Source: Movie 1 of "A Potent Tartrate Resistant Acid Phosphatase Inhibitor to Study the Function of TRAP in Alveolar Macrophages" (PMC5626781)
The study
The authors study the enzyme TRAP in lung macrophages and use a gold-based TRAP inhibitor, AubipyOMe, and the TRAP-inducing cytokine RANKL to test whether TRAP plays a part in macrophage migration.

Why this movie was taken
It is one of four live-imaging conditions (with or without RANKL for 48 h, with or without 80 nM AubipyOMe). This one is without inhibitor; the text does not make clear whether it is the untreated control or the RANKL-pretreated cells. Mouse RAW264.7 macrophages on osteopontin-coated chamber slides are labelled with the dye CFSE (green, marks whole cells) and filmed overnight by confocal microscopy, with 1% zymosan added to stimulate movement. Single panel. Coloured lines are software tracks, coloured by time from blue (early) to red (late). Images were taken every 10 min; the printed clock reads 0:00 h in the first frame and 9:10 h in the last usable one. Many file frames are repeats. Scale bar 100 µm.

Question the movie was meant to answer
Do macrophages on osteopontin move in this condition, and if so how far and along what kind of paths?

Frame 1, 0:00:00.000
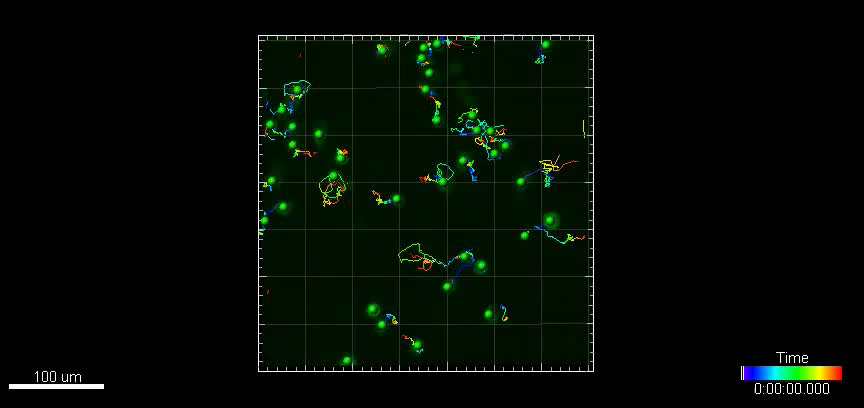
These RAW264.7 macrophages crawl by pushing out actin at the front, gripping the substrate through adhesion receptors and contracting the rear. Here the substrate is osteopontin, which macrophages are known to bind through αv integrins and CD44. TRAP can strip phosphates from osteopontin and, in osteoclasts, this weakens attachment, so secreted TRAP could plausibly loosen a macrophage's grip and help it move. Zymosan, yeast cell wall sensed by Dectin-1 and TLR2, supplies the stimulus. With TRAP uninhibited, this movie gives a reference for motility; whether RANKL has raised TRAP beforehand is unclear.

At time zero roughly 40 macrophages are scattered singly or in loose groups, with no continuous sheet to hold them in place. CFSE fills the cells as soft halos; the uniform bright balls are probably tracking markers, so they cannot be read as cell shape or polarity. Zymosan is unlabelled, so its contact with cells cannot be judged.

No movement has been shown yet, but the overlaid tracks already cover the whole run. They predict mostly local, winding exploration within tens of micrometres, with a few macrophages looping or travelling farther and no shared direction. Some long, straight early segments could be quick displacements or tracking mismatches, which the coming frames should test.

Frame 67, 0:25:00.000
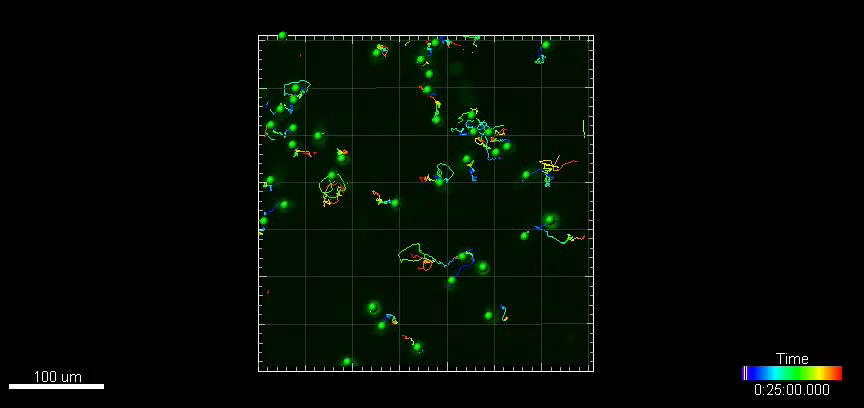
Most macrophages are still holding their positions on osteopontin, and only a few have begun to crawl. Two isolated cells, one in the lower centre and one near the right side, stay almost still for the first 5 to 10 minutes. They then advance about 8 to 10 µm each, roughly 0.4 µm/min averaged over the interval and within the usual range for adherent macrophages. They probably polarised and built a protrusion before releasing the rear, although cell outlines are too faint to show this.

Neighbours shift only a few micrometres, some in other directions, so neither stage drift nor a shared gradient explains the movement. This uneven start could reflect differences in adhesion or zymosan contact between cells, but neither is visible.

Both movers follow the start of their long, straight tracks in small steps, which favours real crawling over tracking mismatch there. Markers that appear for only a few minutes are more likely detection errors than arriving or dividing cells.

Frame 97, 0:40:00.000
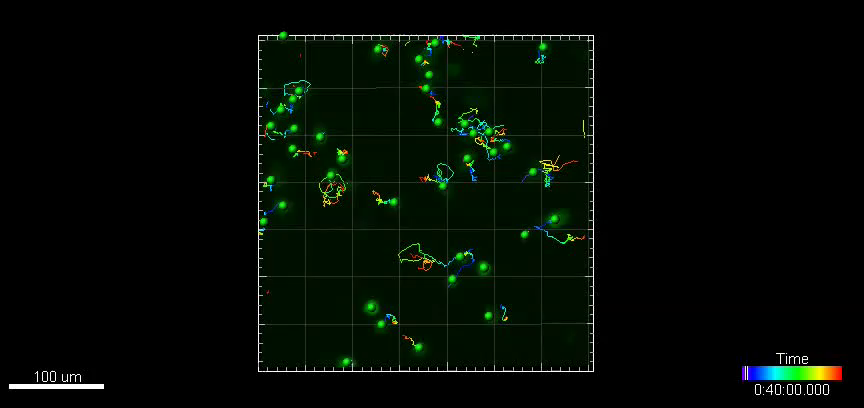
The macrophages are moving in short, unsynchronised bursts, with most still nearly stationary on osteopontin. In the upper-right group, one cell shifts about 11 to 12 µm, with most of the displacement by 30 minutes and almost none after 35. Two isolated cells on the right side move about 8 µm and 5 µm in similar directions, the faster mainly after 30 minutes. The earlier lower-centre mover advances only 1 or 2 µm, so its first push has stalled.

This stop-and-go pattern probably reflects repeated cycles of protrusion, new adhesion and rear release, with pauses when polarity is lost or the rear stays anchored. Other cells drift a few micrometres in different directions, again arguing against flow or a shared gradient. Zymosan uptake could also pause a cell, but neither the particles nor adhesions are visible. The clock runs in 5-minute steps and the cells shift anew at each one, so the bursts are timed to about 5 minutes; if the images were really 10 minutes apart, every rate would halve.

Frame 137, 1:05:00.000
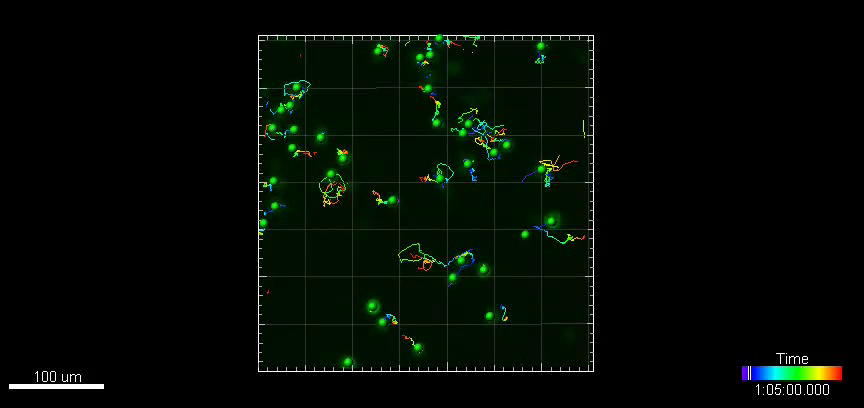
A few more macrophages have started crawling while others turn or rest, so each cell seems to run its own cycle of polarising, moving and losing polarity. One isolated cell on the right keeps its earlier heading and advances about 9 µm, so a front can persist beyond a single burst. The macrophage below and to its right instead backs up about 4 µm, as if its old front lost traction and a new one formed. Near the centre, two neighbours wait until about 50 minutes, then crawl roughly 8 and 5 µm in opposite directions. One at the left advances about 8 µm, mostly in the last steps.

These diverging paths fit local switching of Rac-driven protrusion and adhesion better than a common chemotactic cue, although neither is visible here. In the upper-right group, one cell probably shifts about 11 µm, but its marker drops out briefly and a neighbour's vanishes. Near the top, a marker disappears and another appears about 20 µm away, so this is not safely migration or death.

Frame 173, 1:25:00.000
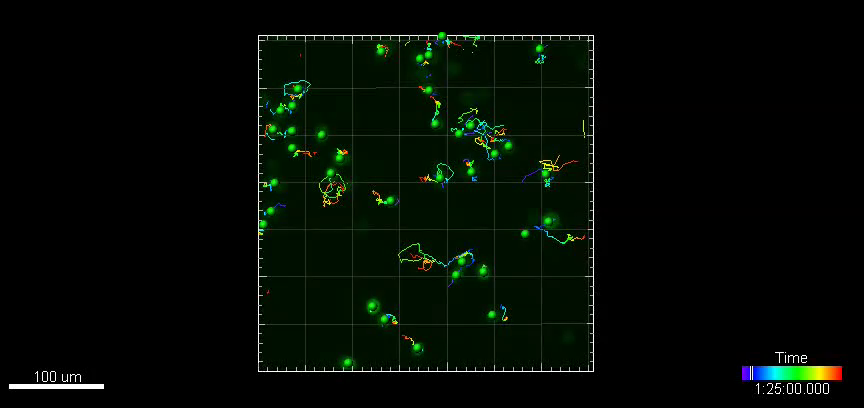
The macrophages are still crawling slowly and independently, but a few now keep a direction long enough to turn short pushes into net travel. The lower-centre cell that had stalled resumes along its earlier heading and gains about 5 µm, so its pause did not erase its direction. It may have kept a weak front, or the adhesions left from its first push may have favoured the same side. Just below the upper-right group, one macrophage moves steadily about 8 to 9 µm toward the lower cells, while the isolated right-hand cell adds about 6 µm. At the left, another moves roughly 7 µm, nearly all by 1:15, then stops.

Most others shift only 1 to 4 µm. Uneven grip on osteopontin or zymosan uptake could hold them back, but this movie cannot separate these. Beside the left-centre loop, a marker appears at 1:10 and is gone by 1:20, so it is probably a detection error rather than a new cell.

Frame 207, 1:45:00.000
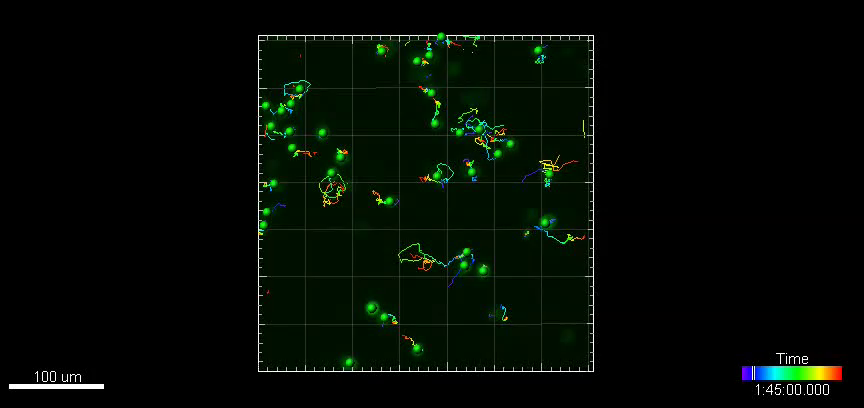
The macrophages are mostly still exploring locally, and the one apparent stronger push comes where two cells meet. In the lower centre, the earlier mover has closed on the neighbour ahead, and from 1:30 to 1:40 a single marker sits midway between where the two were. It is followed by a faint CFSE tail, as if a front had advanced before the rear was retrieved. By 1:45 both markers are back, the lower about 12 µm along the mover's heading and the upper about 10 µm beyond the neighbour's last place. Both cells have been marked separately since time zero, so nothing here suggests division. The gain over the whole interval probably reflects real crawling, but its jump at 1:30 may only be two touching cells sharing one marker.

In the upper-right group, one macrophage appears to shift about 9 µm, faster after 1:35, but the late step lands between it and a short-lived neighbouring marker that then vanishes, so merged detection could exaggerate it too. On the right, the macrophage that backed up earlier moves about 3 to 4 µm, while most others move less than 5 µm.

One right-hand marker flickers and a lower-right marker vanishes by 1:40, probably because detection failed on dim cells rather than because they died or detached.

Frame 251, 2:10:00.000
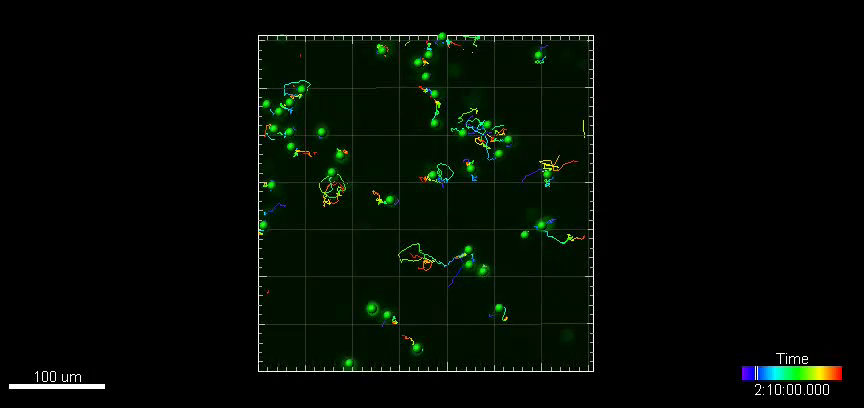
The macrophages are still mostly exploring within a few micrometres, and only one keeps up directed crawling. In the upper-right group that cell advances about 10 to 11 µm toward the upper right in small, steady steps, roughly 0.4 µm/min, so its front probably keeps renewing while the rear releases in step. Two groupmates move only 4 to 5 µm in different directions, so crowding or a shared attractant is not steering the group.

In the lower centre, the earlier mover gains only about 5 µm, so its push has slowed. Both markers there now persist, about 15 µm apart, as expected for two neighbouring cells.

A marker returns at 2:10 about 10 µm from where the lower-right one was lost, supporting failed detection rather than death. Another, back from 2:00 on the right, sits where the flickering marker stood since the start, over CFSE glow that never left, so it is the same macrophage and neither an arrival nor a division. A left-edge marker is gone by 2:05; whether that cell left the field is unclear.

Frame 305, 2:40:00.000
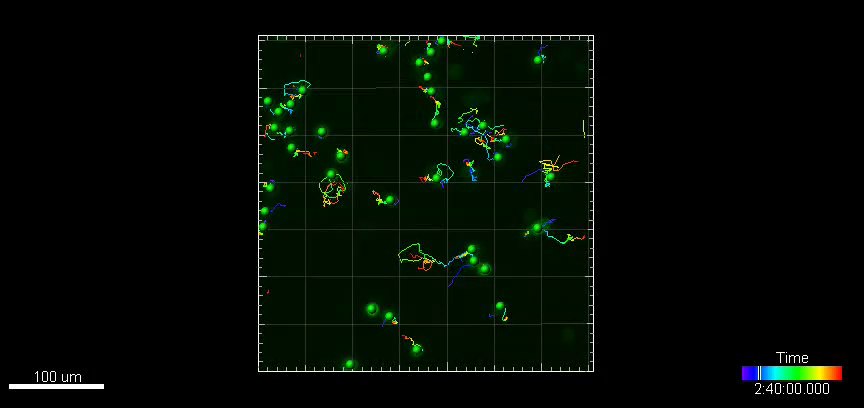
The macrophages have moved into a quieter phase, with most shifting 5 µm or less in half an hour, so they are probably testing their surroundings with short-lived protrusions while adhesions hold the cell body. The typical cell was already this slow; what has faded is the few longer pushes. In the upper-right group no cell repeats the earlier 10 µm advance, so that persistent front has probably weakened.

In the lower centre, the lower of the two close neighbours shifts about 7 µm toward the upper right, mostly by 2:20, narrowing their gap from about 15 to 11 µm. They stay separately marked, so nothing suggests fusion. On the right, the macrophage that has been backing up pauses until about 2:20, then gains about 5 µm in the same backing direction, so direction can outlast a short pause. The isolated cell above it moves only about 3 µm, downward rather than along its early heading.

A nearby marker vanishes by 2:35 and one below the upper-right group by 2:40; neither loss establishes death or detachment. A marker at 2:40 lies on a left-edge track, so the cell lost there earlier may never have left the field.

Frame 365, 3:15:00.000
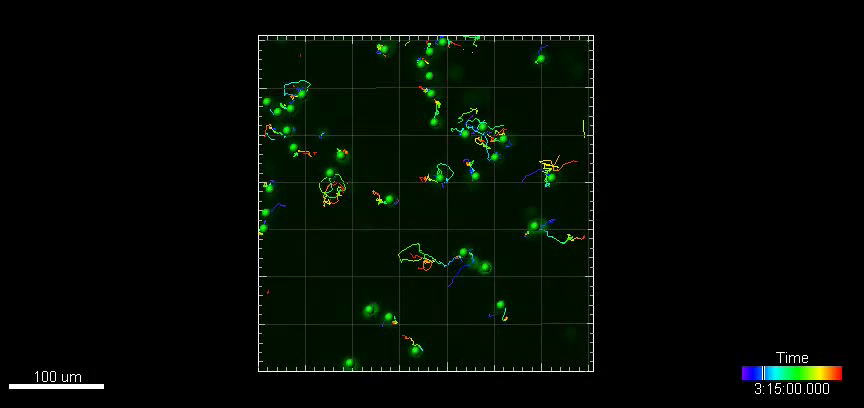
Most macrophages remain in the quiet, exploratory phase, shifting 5 µm or less, while one lower-centre cell has probably reversed direction. The upper of the two close neighbours hardly moves until 3:05, then its marker jumps about 7 µm away from its partner, back along the outgoing stretch of its track. A new front may have formed on the side away from contact, as in contact inhibition of locomotion, or the old front may simply have collapsed. The partner's marker disappears at the same time although CFSE glow remains between the cells, so reassignment of the marker could exaggerate this move; fusion or death is not shown.

The lower right macrophage that had resumed backing up now shows no sustained crawling, gaining only 3 to 4 µm. Below the upper-right group, the marker lost earlier returns by 2:50 on the same track, about 7 µm farther along, then creeps about 4 to 5 µm. That cell therefore survived and kept crawling while it was unmarked, so a lost marker need not mean a resting cell. Two left-side markers are now lost, with their cells' fate unclear.

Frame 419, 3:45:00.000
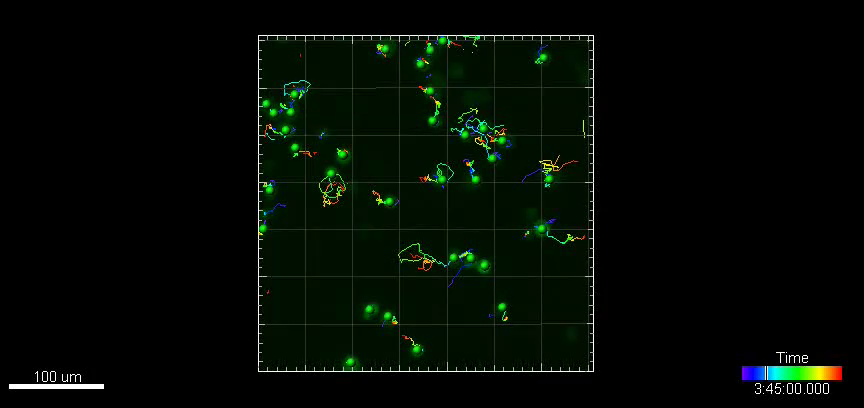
A few macrophages are leaving the quiet phase, while most stay within about 4 µm. In the lower centre, the cell that reversed keeps going, adding about 11 to 12 µm away from its neighbours, most of it by 3:25. The middle neighbour's marker is back by 3:25, so that cell was probably never lost, and the reversal now looks like real crawling rather than marker reassignment. Its new front has probably stabilised, with the old side contracting as the rear. Contact repulsion remains possible, but the neighbours do not visibly retreat in turn.

The lower right-side macrophage, which backed up earlier, gains about 8 µm onto its rightward track, mostly after 3:30. In the upper-left group one cell moves about 8 µm the opposite way, more steadily. Such opposed, staggered starts again suggest that each cell sets its own polarity.

Markers at the left edge and left-centre come and go within minutes, which says nothing about survival. One near the top is gone by 3:25, its cell's fate unclear.

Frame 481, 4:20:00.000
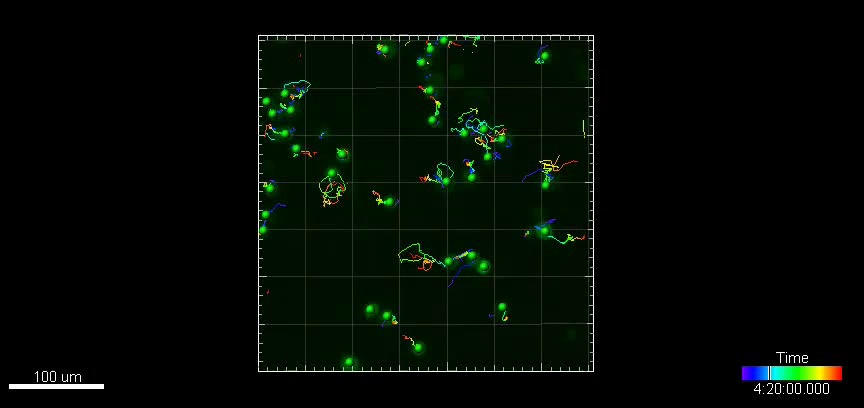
The macrophages are still mostly probing within about 5 µm, with a few taking brief turns at crawling. In the upper-left group, one cell crawls about 10 µm toward the left edge in small, even steps, roughly 0.3 µm/min, onto the side of its looping track. Its front is probably renewing while the rear releases in step, and groupmates do not follow.

In the lower centre, the reversed cell adds about 6 to 7 µm away from its neighbours by 4:00, then stalls. It was already clear of the middle neighbour, so contact repulsion alone no longer explains this move well; a front that outlasts the contact could.

The isolated right-hand cell moves about 7 µm, mostly after 4:00, but downward, so it has probably turned from its old heading. The central looping cell starts still later, gaining about 5 µm after 4:05.

A left-edge marker returns at 4:05 by an early track, suggesting a missed cell was redetected rather than a newcomer arriving.

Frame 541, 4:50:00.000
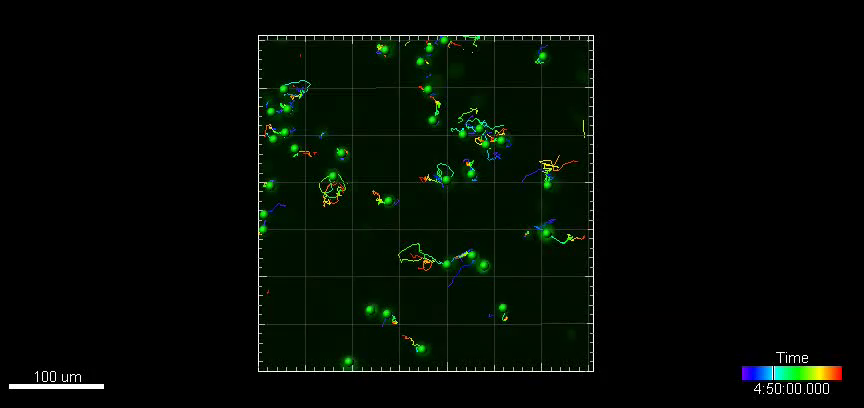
The macrophages remain mostly in local exploration, shifting about 5 µm or less, while one cell in the upper-right group makes the only sustained advance. From the lower side of that group it crawls about 13 µm toward its groupmates, at roughly 0.4 µm/min and slowing after 4:40 as it nears them. Its front probably keeps renewing until it meets neighbours or loses traction, but protrusions and contact are not resolved. The groupmates barely move, so this is not mutual attraction and the approach may be chance.

The earlier crawlers have quietened: the isolated right-hand cell gains only about 1 µm and the reversed lower-centre cell 3 to 4 µm, consistent with fronts that last tens of minutes and then fade. The upper-left cell adds about 5 µm, but upward, so it has begun to turn from its run toward the left edge onto its looping track.

At the left edge, one marker drops out around 4:30 and returns in place by 4:40, so that cell persisted. One upper-left marker is lost early, and another appears about 12 to 14 µm from a neighbour at 4:45; no splitting is visible, so neither death nor division is shown.

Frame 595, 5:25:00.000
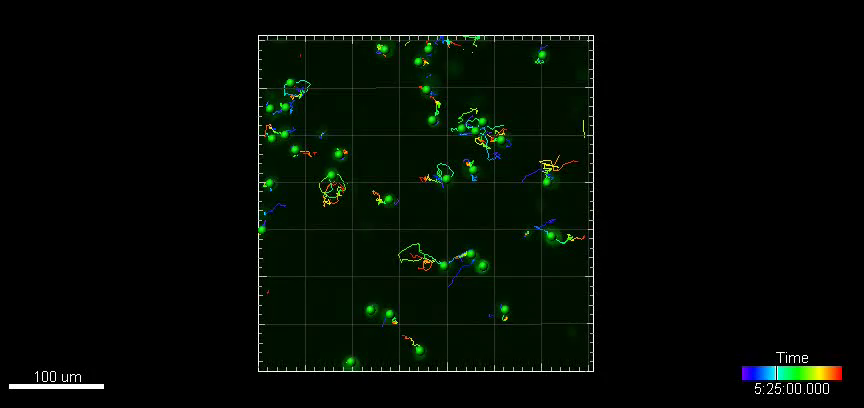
Movement picks up in the upper-right group, where last interval's crawler pushes on between its groupmates instead of stopping beside them. It rests until about 5:05, so its slowing near them was a pause, then covers roughly 16 of its 18 µm by 5:25, at about 0.8 µm/min. The front probably survived the rest, and sudden release of a held rear could explain the restart, though neither is resolved. Its marker is missing at 5:20 and is picked up about 10 µm farther on at 5:25, so the last step could include an identity swap with a close neighbour. The neighbour ahead moves about 8 µm away and another about 5 to 6 µm, while the right-hand groupmate stays put. This could be pushing, contact repulsion or chance.

In the upper-left group, the cell that crawled toward the left edge curves back, moving about 9 to 10 µm along its loop, as expected if protrusion gradually shifts around the cell. The lower right-side macrophage adds about 5 to 6 µm along its track.

Most others move less than 5 µm. A left-edge marker is lost after 5:15, its cell's fate unclear.

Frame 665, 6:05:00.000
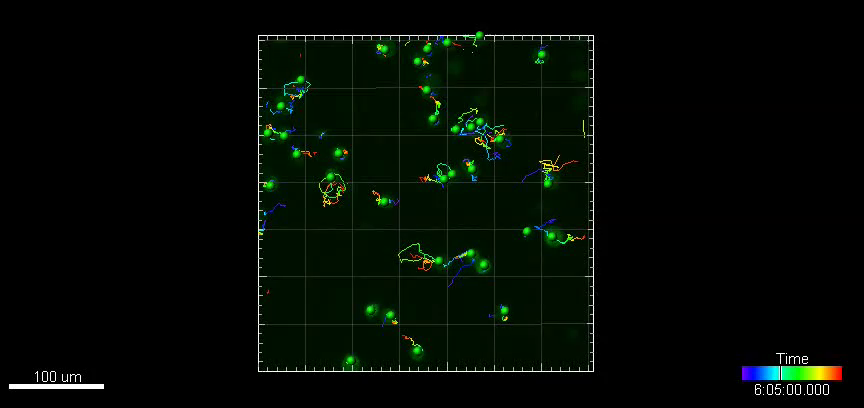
The macrophages are back to mostly local probing, with a few continuing to turn or crawl. In the upper-left group, the looping cell moves about 12 µm along its arc, faster after 5:35. It now heads rightward, having crawled left earlier, without a stop or abrupt reversal, which supports a front that gradually shifts around the cell edge. A lower neighbour shifts about 7 µm another way, so no common cue is evident.

The upper-right crawler gains only about 5 to 6 µm, so its surge has faded. The groupmate to its left moves about 7 µm in a similar direction, so the gap widens by only about 2 µm, which gives little support to pushing or contact repulsion. The neighbour that had moved away above it is unmarked from about 5:40 to 6:00 and then marked again close to its old place. In the lower centre, the reversed cell resumes its heading by about 6 to 7 µm.

The central looping cell advances about 7 to 8 µm after 5:40; at 6:05 a second marker appears about 10 µm behind it. An unresolved neighbour or split detection could explain this, and division is not shown. One left-edge cell reaches the border by 5:35 and is unmarked by 5:50, so it probably left the field.

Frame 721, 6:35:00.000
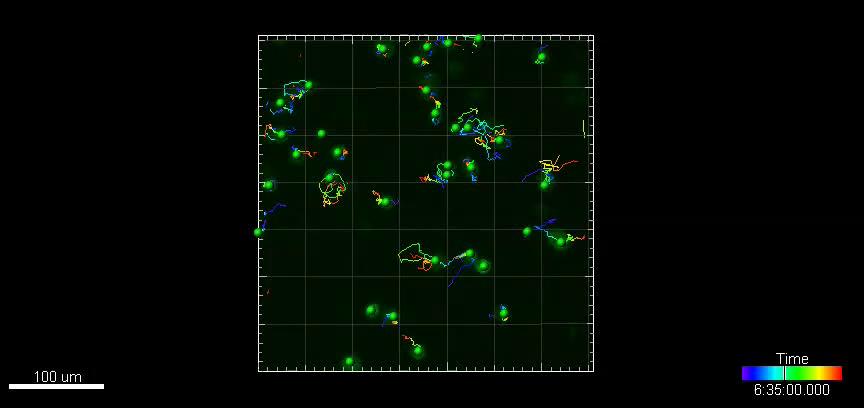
The macrophages remain mostly in local probing, shifting under about 5 µm, while three show clearer movement. The lower right-side macrophage holds still until 6:15, moves about 8 µm along its track within one 5-minute step, then adds only 3 to 4 µm by 6:35. Such a step, about four times the pace of the steady crawlers, could be a held rear letting go, after which new adhesions slow the cell, though neither is resolved. In contrast, the upper-left looping cell moves about 9 to 10 µm around its arc, mostly by 6:25, and begins bending downward, again as if protrusion shifts gradually around its edge.

In the centre, both close markers persist to 6:25, favouring two neighbouring cells over a split detection. One then probably moves about 10 µm along the loop, but a dropout at 6:30 leaves its identity uncertain.

A marker returns at 6:20 on the left border, at the end of an existing track, so the cell I thought had left may only have straddled the edge. One left-side marker and one upper-right marker are lost, with their cells' fates unclear.

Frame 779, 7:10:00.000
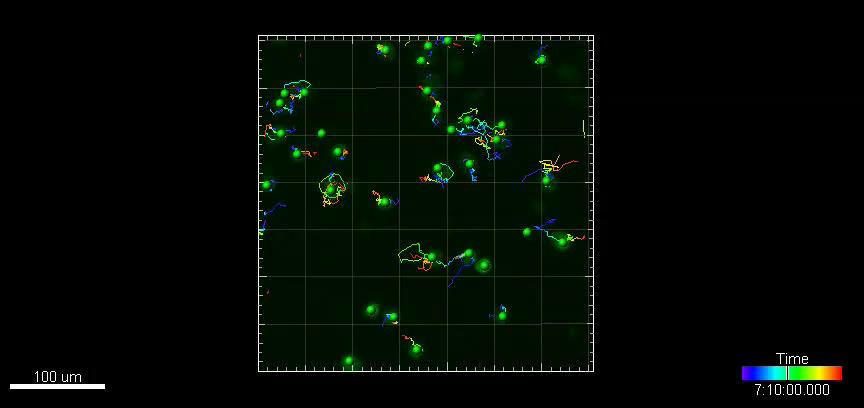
Several macrophages start or renew crawling, each on its own schedule, while most still shift less than 5 µm. The left-centre cell stays put until about 6:50, then moves about 13 µm down into the middle of its circular track, mostly by 7:00. This would fit a new front forming or a held rear releasing. In the centre, the upper of two close neighbours does the reverse, crawling about 10 µm away by 6:50 and then slowing. The lower hardly moves, so nothing suggests mutual repulsion; its marker is gone by 7:10 and its fate is unclear.

The upper-left looping cell curves downward by about 9 µm in small steps, again as if protrusion shifts gradually around its edge. In the upper-right group, one cell moves about 8 µm upward after 6:45. A marker back by 6:50 then travels about 10 µm rightward, and is probably the macrophage lost there earlier. The left-edge marker disappears again by 6:45, which fits a cell straddling the border. A second upper-left marker appears without a visible split, so division is not shown.

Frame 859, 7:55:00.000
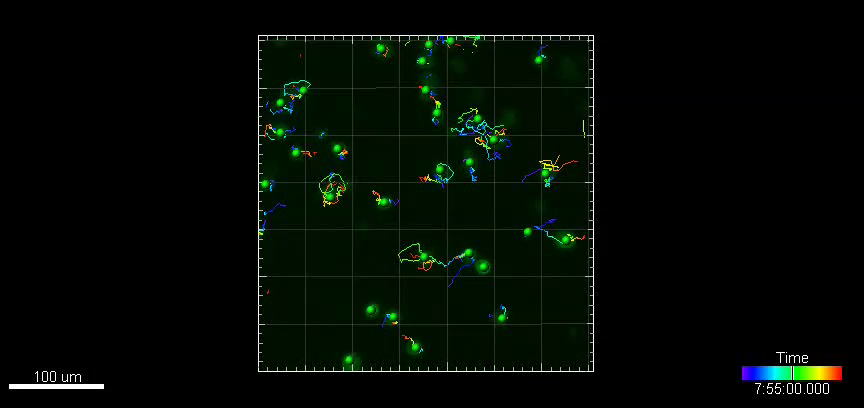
The macrophages are still mostly probing locally, moving under about 5 µm, while a few show how a front persists, turns or fails. The left-centre cell continues down and left about 7 to 8 µm until 7:30, pauses, then moves about 5 µm down and right, as if its leading edge turned without losing polarity. In the lower centre, the cell that reversed hours ago adds about 8 µm on that heading, then stalls after 7:40.

The central cell appears to crawl about 8 µm back down by 7:45, then jump up about 7 µm. Front collapse and repolarisation could explain this, but so could one marker shifting between it and the unmarked neighbour below. In the upper-right group, one cell moves about 10 to 12 µm rightward, mostly after 7:20, while the nearest marked cell stays put. The groupmate at the right of that group loses its marker by 7:20, but a broad, dim CFSE patch about 16 µm wide stays there and shifts about 8 µm up and right by 7:55. That macrophage has therefore probably not died; it may have spread thin or lifted out of focus, and it is still moving. The isolated right-hand cell gains about 7 µm upward, undoing its earlier downward turn.

Several other markers drop out, including one in the upper-left group; those cells' fates are unclear.

